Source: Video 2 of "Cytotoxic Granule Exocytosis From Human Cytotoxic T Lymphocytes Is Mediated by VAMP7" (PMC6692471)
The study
The authors work with primary human cytotoxic (CD8+) T lymphocytes, which kill target cells by releasing cytotoxic granules at the contact site, the immunological synapse. They ask which vesicle SNARE proteins take part in granule release, using imaging, knockdown and killing assays.

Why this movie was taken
To follow a candidate vesicle SNARE, VAMP7, and a granule cargo together in a live cell. A bead-stimulated T cell co-expressing both constructs sits on a glass coverslip coated with anti-CD3 antibody, which stands in for a target cell. TIRF microscopy shows only a thin layer next to the glass. Three panels show the same cell: left, VAMP7-pHuji (red; pHuji is pH-sensitive, dimmer in acidic compartments and brighter at neutral pH); middle, granzyme B-mTFP (green; soluble cytotoxic granule cargo); right, merge (overlap yellow). The printed clock runs from 00:00 to 00:24, apparently minutes:seconds, so about 24 s. The supplement mentions a 5 µm scale bar, but none is evident in the frames supplied.

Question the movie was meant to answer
Where are the two markers relative to each other at the contact site, and how does each signal change over time?

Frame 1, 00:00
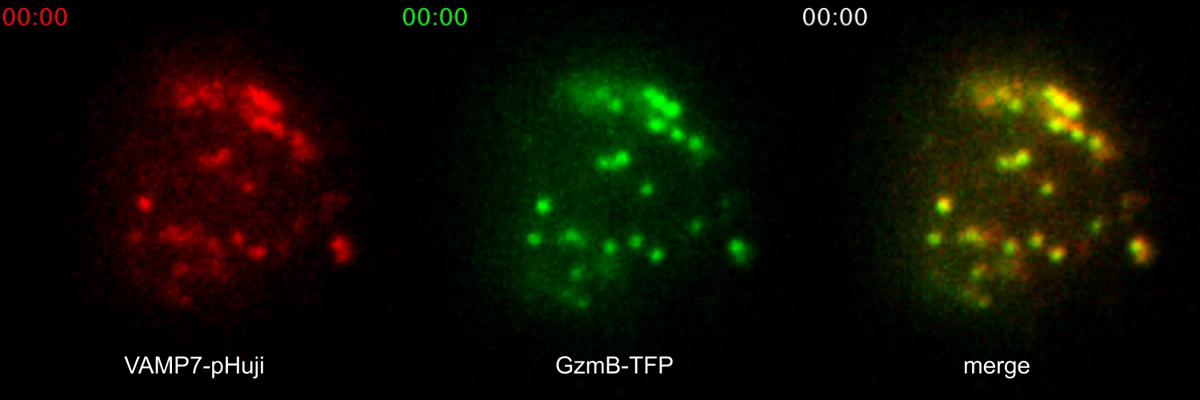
This cytotoxic T cell is pressed against anti-CD3, which engages its T-cell receptor as a target cell would. In such cells, receptor signalling is known to bring lytic granules, acidic lysosome-related organelles holding perforin and granzyme B, to the synapse, where a vesicle SNARE pairs with plasma-membrane SNAREs to drive fusion. VAMP7, a longin-domain SNARE of late endosomes and lysosomes, is a candidate for that step.

The two reporters should separate the possibilities. If a granule carrying VAMP7 fuses, its lumen neutralises, so pHuji (presumably luminal) should flare and spread into the membrane while granzyme B escapes. Movement away from the glass should instead dim both together.

At the start, the cell already holds some two dozen granzyme B granules within the thin layer beside the membrane, many gathered in an arc along one margin and others scattered across the contact. Most also carry VAMP7, so the SNARE appears to reside on cytotoxic granules, though closely packed organelles could blur together at this resolution. VAMP7 looks patchier, and a faint area at the cell edge has little granzyme B, perhaps another endosomal compartment. VAMP7-pHuji is visible before any observed fusion, so acid quenching is probably incomplete. One frame cannot show whether granules are docked or merely nearby.

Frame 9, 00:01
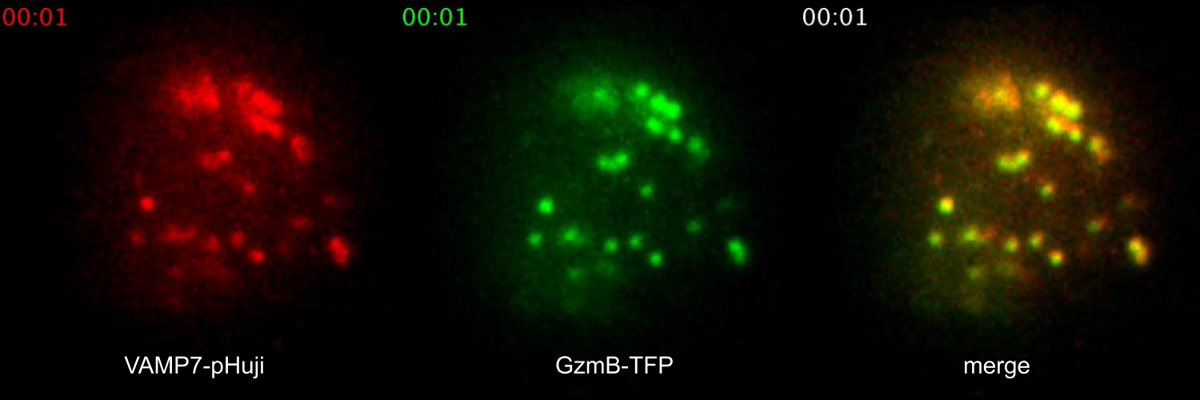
The cell is probably releasing a granule at one end of the crowded arc, the first fusion event. For most of this second the patch there barely changed. Then, from one frame to the next (about a quarter of a second), VAMP7-pHuji brightened where a distinct granzyme B granule had sat, and a VAMP7 cloud appeared around it, strongest at the granule and fading with distance across much of the contact. The granule's granzyme B spot gave way to a fainter granzyme B haze around it. A pore opening would do this: the acidic lumen neutralises, pHuji brightens and spreads, and cargo escapes. In other human cytotoxic T cells, loss of a granule within a single frame with a surrounding cloud marks fusion, whereas retreat dims it over several frames (PMC4546685). Whether the loss lasts cannot be told yet.

Near the opposite margin, a few granules faded gradually in both markers, as expected if they retreat from the glass rather than fuse. Elsewhere, most granules held position and kept their granzyme B, suggesting they are tethered or confined; being near the membrane has not been enough to trigger their release.

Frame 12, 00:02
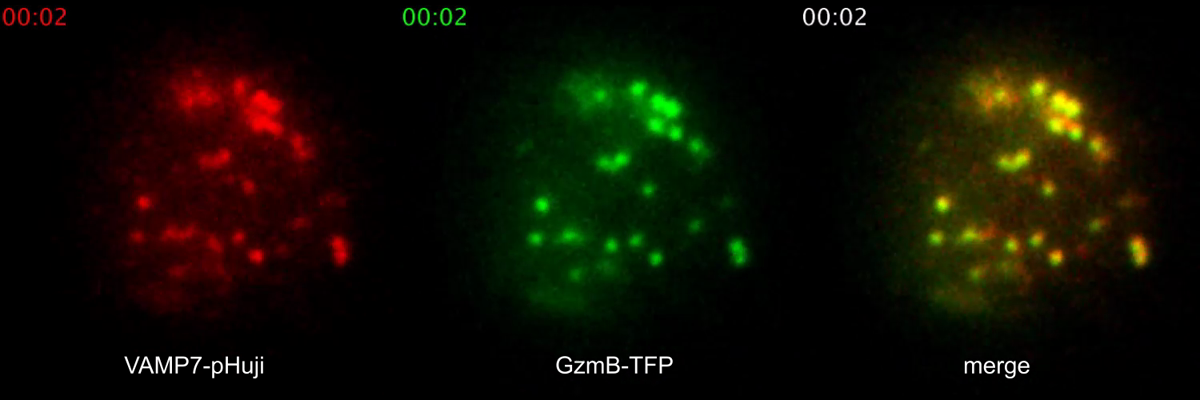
The release in the arc's patch is confirmed: the granzyme B spot that vanished during the VAMP7-pHuji flare stays absent, and the VAMP7 cloud has almost gone by the next frame. Cloud and cargo disappeared together, as expected if the lumen's contents escaped and the freed pHuji signal spread away from the site. The small granzyme B spot still distinct in the patch is a neighbour that was already there, so only one of two adjacent granules fused. VAMP7 at the emptied place returns to about its earlier level, a diffuse haze that was present before the flare and probably belongs to nearby granules or endosomes rather than to freed SNARE.

On the side of the contact away from the densest cluster, one granule drifts slightly and dims a little in both markers, probably moving slightly away from the glass. Near the opposite margin, faint haze strengthens in both markers, perhaps as deeper organelles or membrane approach the glass. The main cluster keeps both VAMP7 and granzyme B, so its granules remain unreleased.

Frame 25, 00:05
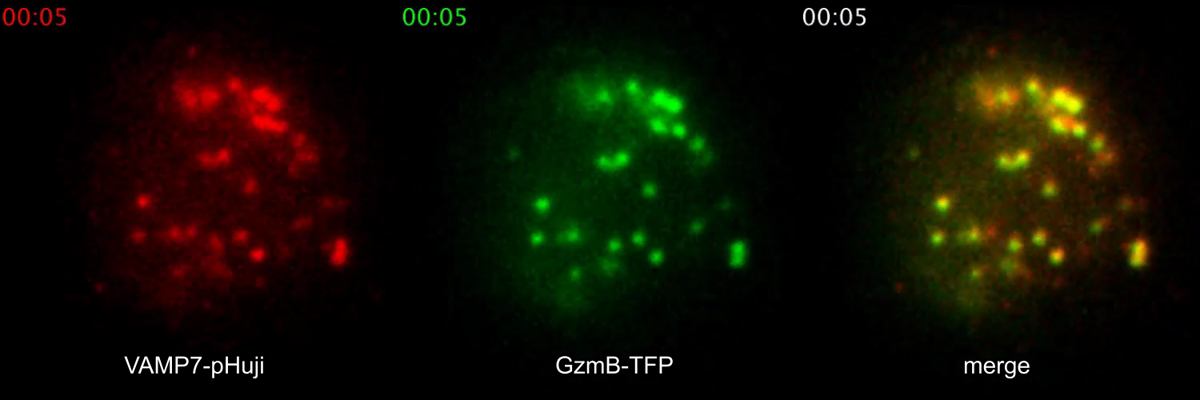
The T cell releases no further granule over these three seconds: no granzyme B spot vanishes with a local VAMP7-pHuji flare. Most granules hold their places and keep both markers, jiggling only slightly, as expected if tethers or cortical actin confine them while fusion waits on a further trigger, probably calcium. Within the main cluster, VAMP7 resolves into two more distinct groups, and the paired granules at the cell edge draw closer together, so the granules shift locally without emptying.

The patch of the first release keeps its VAMP7-rich haze around the surviving granzyme B granule, and the released granule's place is not refilled. The haze was there before the release, so its persistence says nothing against fusion; it probably comes from clustered endosomes or granules that did not take part.

Near the opposite margin, the granzyme B haze fades and VAMP7 weakens with it, suggesting that the deeper material is receding. A faint VAMP7 spot at the cell's edge appears without obvious granzyme B, perhaps a separate endosome.

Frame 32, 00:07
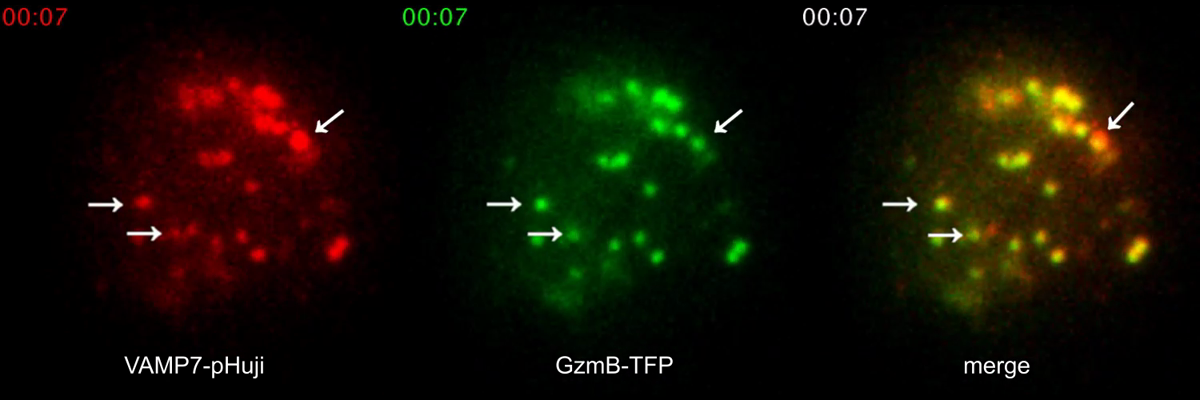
The cell probably releases a second granule at 00:06, and a third at the arc's outer end then begins to fuse. The second sat between the arc's outer end and the paired granules at the cell edge. Its VAMP7-pHuji rose with a cloud spreading over that side of the contact; its granzyme B weakened in the same frame behind a faint haze and was gone by the next, and VAMP7 there then fell below its earlier level. Abrupt loss with a surrounding cloud fits fusion rather than retreat.

At the arc's outer end, VAMP7-pHuji was faint, rose over a few tenths of a second, then jumped to a compact spot among the brightest in the cell, while granzyme B stayed in place at about the same brightness. A move toward the glass should have raised both markers, so the likelier cause is a pore letting protons out and neutralising the lumen. Granzyme B may remain because the pore is still narrow or the cargo leaves its dense core slowly.

The authors' other two arrows mark granules still holding granzyme B, with no VAMP7 flare; VAMP7 at the lower one is weak. The paired granules pivot together, keeping both markers.

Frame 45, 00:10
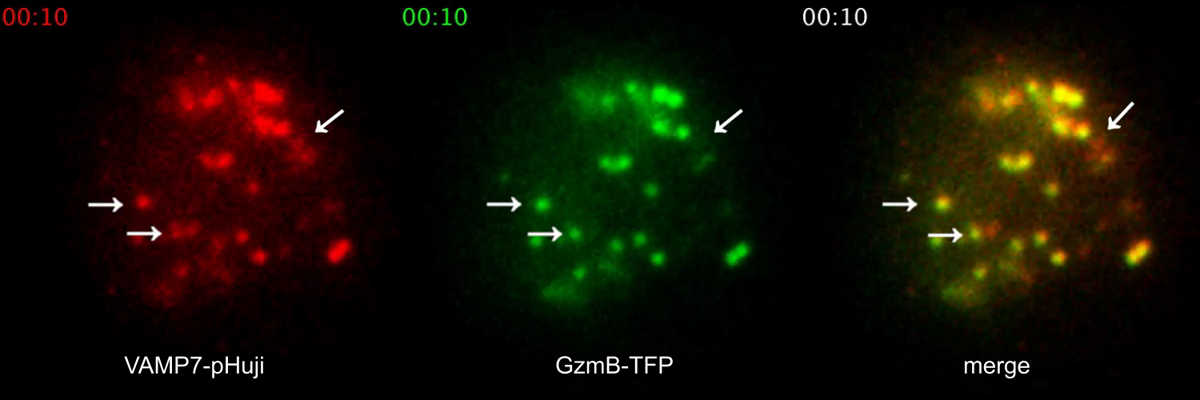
The T cell has released the granule at the outer end of the arc, completing the event that began with the VAMP7 flare. VAMP7-pHuji is at its brightest at the start of this interval, with a halo around the granule; one frame later the bright spot and the granzyme B beneath it are both gone, and neither returns over the next two to three seconds. As the spot vanishes, a weak VAMP7 rise is spread broadly around the site, then fades. The order, pHuji flare first with cargo retained for several tenths of a second and then abrupt loss of both, fits a pore that neutralised the lumen, then widened to let granzyme B out while the VAMP7-pHuji signal dispersed. Retreat from the glass could also remove both markers, but would not explain the flare or the spread. Re-acidification alone should have spared the granzyme B.

The faint VAMP7 haze left there was present before the flare, so it cannot be counted as freed VAMP7.

The immediate neighbours in the arc keep both markers, so release was confined to one granule and did not spread. The granules at the other two arrows also still hold granzyme B, with no flare.

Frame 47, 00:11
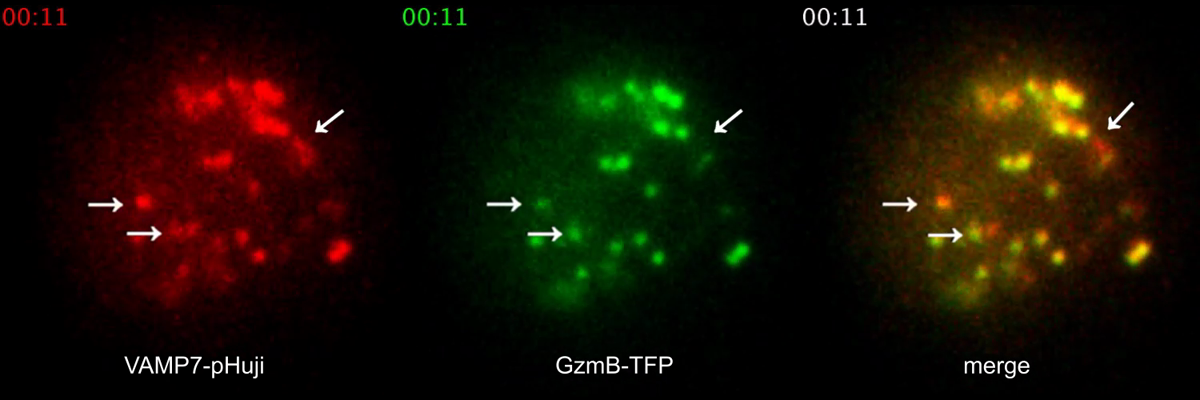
The T cell is releasing a fourth granule, at the upper of the two paired arrows. Its VAMP7-pHuji brightens modestly in place while granzyme B is still there; a frame later granzyme B drops to about half and a VAMP7 cloud surrounds the granule, brightest beside it and reaching across much of the contact. A faint granzyme B haze appears around the site too. Retreat from the glass would give neither cloud, so a pore has probably opened, letting soluble cargo out and neutralised pHuji signal spread.

The flare is smaller than at the arc's outer end, and a compact VAMP7 spot remains at the centre. Its lumen may have been only weakly acidic, or part of that spot may be a neighbouring VAMP7 compartment that has not fused. The granzyme B remnant shows that release is still under way or incomplete.

The lower arrowed granule and the main cluster keep their cargo, so release again involves a single granule. The site at the arc's outer end remains empty of its granule, supporting that earlier reading.

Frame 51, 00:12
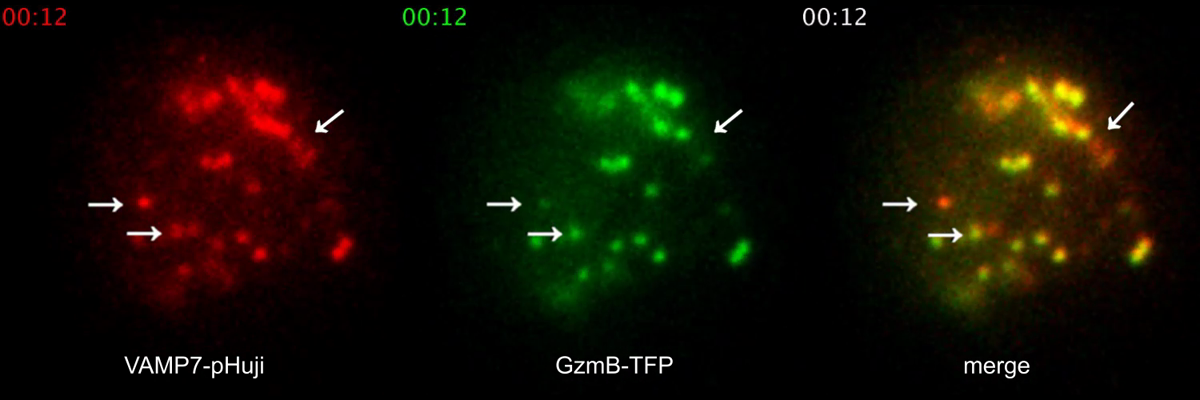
The fourth granule, at the upper paired arrow, has finished losing most of its granzyme B but still shows compact VAMP7. The cargo remnant fades to a trace, about a fifth of its earlier level, within a few tenths of a second. The VAMP7 cloud is nearly gone in the first frame of this interval, as expected if the released pHuji signal spreads thin or leaves the gap under the cell. Retreat from the glass should have dimmed both markers and made no cloud.

The VAMP7 spot that remains has about the same place and brightness as before the flare. So the released pool was probably largely invisible while acid, and the spot may be SNARE held behind a narrow or resealed pore, SNARE clustered in the plasma membrane, or an adjacent VAMP7 compartment that did not fuse. In cytotoxic T cells expressing synaptobrevin2-pHuji, most signals vanished in under a second but about a fifth decayed far more slowly, which was attributed to slow pore widening or stable clustering (PMC10233144).

The lower arrowed granule keeps its granzyme B with weak VAMP7, and the main cluster stays loaded, so release remains confined to single granules.

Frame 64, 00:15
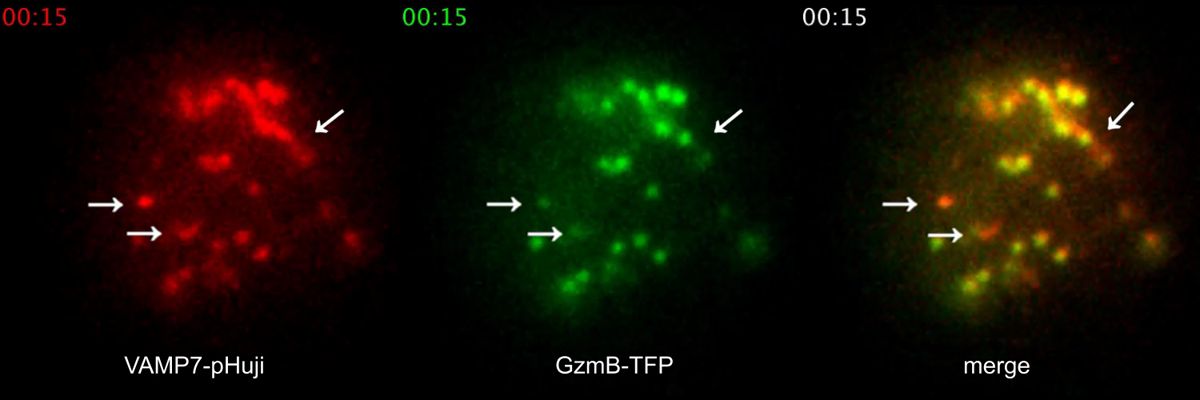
The T cell releases a fifth granule, at the lower paired arrow, in the first half-second of this interval (00:12). Its weak VAMP7-pHuji flares sharply for a single frame with a cloud around it while granzyme B is still in place; in the next frame granzyme B falls by more than half and does not recover. This flare-then-loss order repeats that at the arc's outer end and fits a lumen neutralised through a pore before the cargo escaped. VAMP7 at the granule then drops below its earlier level as the cloud disperses. The short streak that remains is mostly a neighbouring VAMP7 structure that was there before the flare, somewhat brighter now, so it is weak evidence for SNARE held at the release site. A faint granzyme B remnant persists.

The paired granules at the cell edge provide the contrast: both markers dim and blur together over about three seconds, with no flare or cloud, as expected if the granules withdraw from the membrane with their cargo. Near the opposite margin, granules sharpen in both markers, probably moving closer to the glass.

At the upper arrowed site, VAMP7 remains bright and compact over a faint granzyme B trace. The main cluster remains loaded.

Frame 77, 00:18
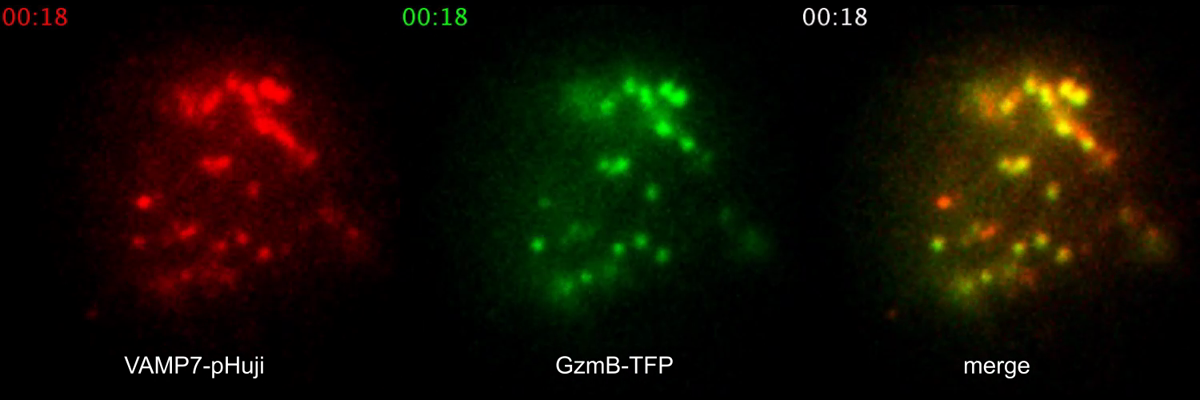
The T cell shows no clear new release over these three seconds: no granule flares in VAMP7-pHuji and then loses its granzyme B. The main cluster stays loaded, so fusion remains sporadic even though many granules lie close to the membrane. The outermost loaded granule of the arc slides slowly toward the place vacated by the arc-end release, keeping both markers, so docked or tethered granules can still move along the membrane.

The upper arrowed site still holds bright, compact VAMP7 about seven seconds after its cargo left, with only a trace of granzyme B. VAMP7 free in the plasma membrane should have spread by now, so this SNARE is probably held in the partly emptied compartment, in a membrane cluster, or in an overlapping endosome, still near neutral pH. The lower arrowed site does not regain its cargo, and the VAMP7 streak beside it persists.

Near the opposite margin, the brightest granules dim in both markers, and the paired granules at the cell edge fade further, fitting withdrawal from the glass. A granule beside the lower site sharpens in both, probably approaching it. Granules therefore keep exchanging with the membrane-proximal layer without releasing cargo.

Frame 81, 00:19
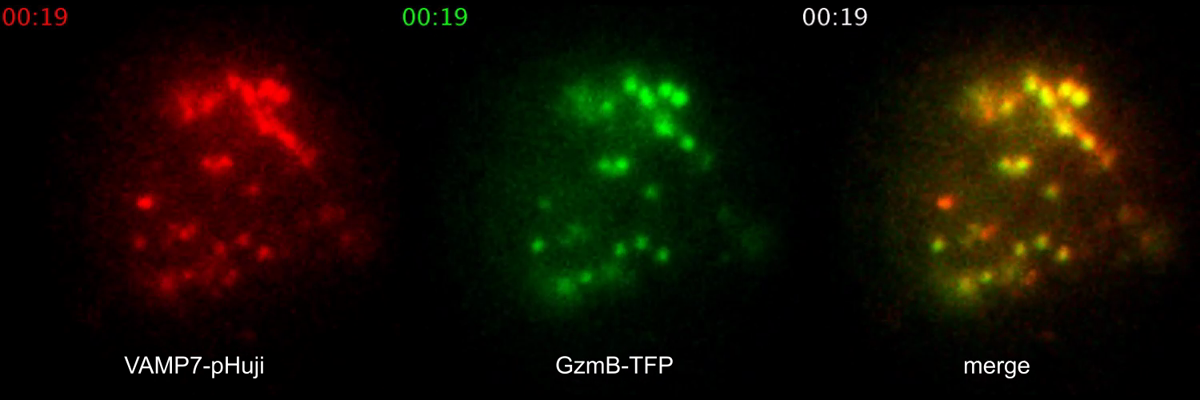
The T cell releases no further granule in this second: no granule shows a VAMP7-pHuji flare or an abrupt loss of granzyme B. The main cluster and the central pair stay loaded with both markers, so proximity to stimulated membrane is still not enough for fusion.

At the upper arrowed site, VAMP7 remains compact and bright with little granzyme B, so it has neither dispersed nor visibly re-acidified. The weaker VAMP7 streak beside the lower arrowed site looks slightly dimmer and more broken, but the change is too small to distinguish slow dispersal from flicker.

A lone granule between the central pair and the main arc's outer arm has dimmed gradually in both markers over the preceding seconds, probably withdrawing slightly from the glass, and changes little now. In the patch of the first release, VAMP7 softens in one group while the surviving granule's granzyme B persists nearby, more likely local rearrangement than release.

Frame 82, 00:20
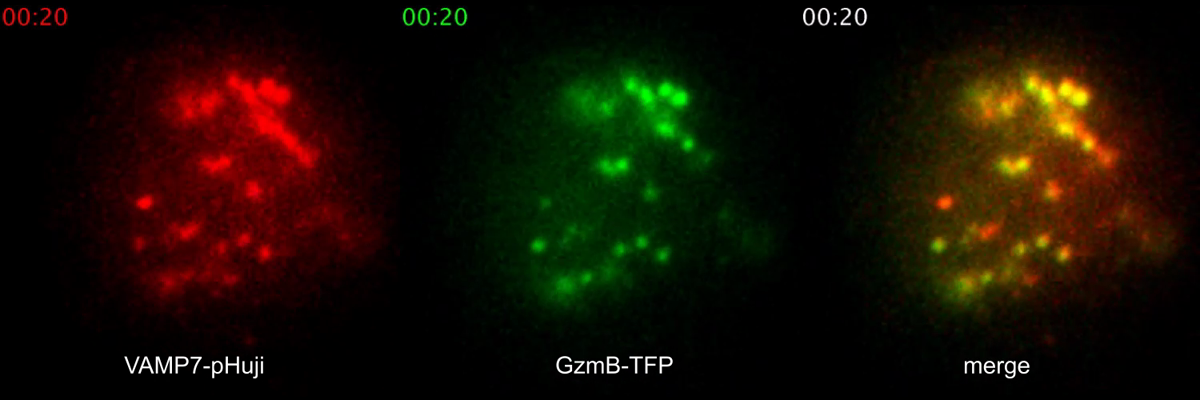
The cell is probably fusing a sixth granule: the lone one between the central pair and the arc's outer arm. Its VAMP7-pHuji brightens abruptly into a compact spot, and a VAMP7 cloud centred on it reaches across much of the contact, while its granzyme B remains at about the same brightness. An approach to the glass should raise both markers and make no cloud, so a pore neutralising the lumen is likely, with pHuji signal already spreading and most cargo still inside. A slight granzyme B haze around the granule hints that some is leaving. The slow dimming before this shows that a granule that seemed to be drifting from the glass could still fuse.

VAMP7 also strengthens at the tip of the arc's outer arm, where granzyme B stays faint. The cloud explains part of that gain; the rest may come from a cargo-poor endosome or a partly emptied granule.

The VAMP7 streak beside the lower arrowed site firms up again, so its earlier dimming was probably flicker. The upper arrowed site keeps its VAMP7, and the main cluster remains loaded.

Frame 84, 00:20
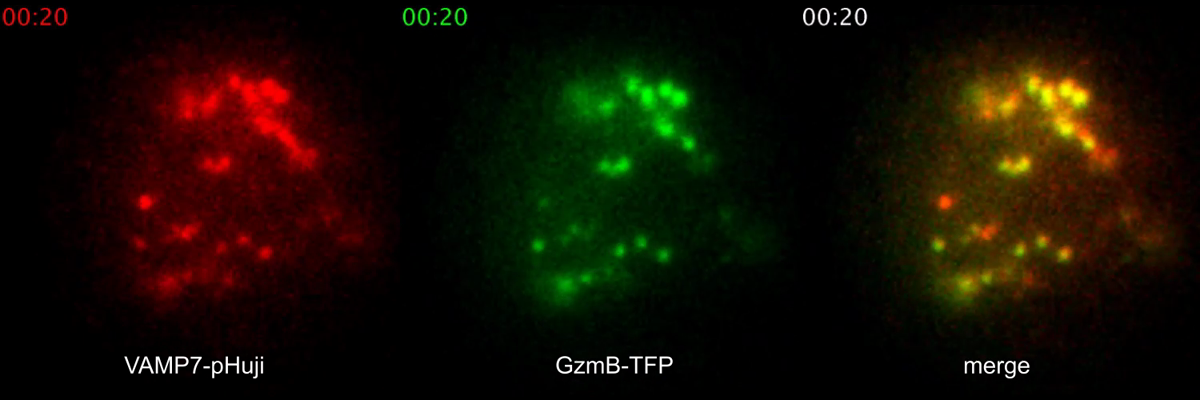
The T cell has released its sixth granule, the lone one between the central pair and the arc's outer arm. Granzyme B vanishes in the frame after the VAMP7-pHuji flare, VAMP7 drops to a barely detectable trace within two, and neither returns. The VAMP7 cloud flattens and spreads outward over these frames, weakening near the site while it lingers farther away. Flare, spread and joint loss fit a pore that neutralises the lumen and then widens, letting cargo escape and the VAMP7-pHuji signal disperse; retreat would explain neither flare nor cloud. Spread across much of the contact within about half a second is fast for a membrane-anchored SNARE, so some of the signal may be pHuji clipped free by granule proteases, though that is a guess.

The upper arrowed site still holds bright VAMP7 after its cargo loss, so retention there contrasts with the dispersal seen here.

At the outer arm's tip, VAMP7 falls back over the next frames without a clear granzyme B change, so it shows no sign of cargo release. The main cluster and central pair remain loaded.

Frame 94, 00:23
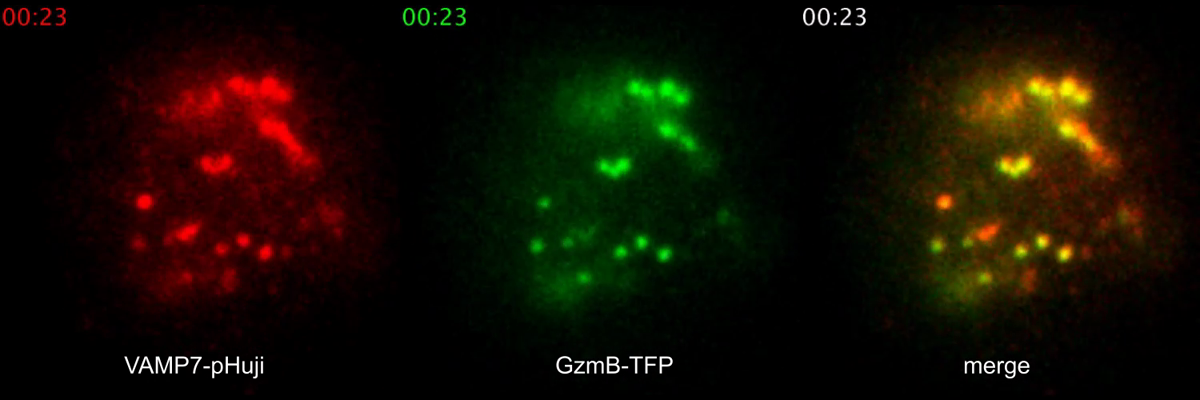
The T cell shows no clear further release over these three seconds. Instead, its granules shift together in the last half-second, after a stable start. The central pair and the granules near the lower arrowed site brighten and sharpen in both markers, as expected if they move closer to the glass. The granules in the patch of the first release and near the opposite margin blur or fade in both, probably withdrawing with their cargo; the patch's last distinct granzyme B spot fades over two frames without a VAMP7-pHuji flare or cloud. The contact membrane may be reshaping, though a small focus change could contribute.

VAMP7 at the upper and lower arrowed sites also brightens, so that gain need not mean further neutralisation. At the upper site, a small granzyme B spot is clearer under the VAMP7, so release there was probably partial, unless another granule has arrived.

The lone granule's site stays empty while its neighbours sharpen, supporting release there. Most of the main cluster remains loaded.

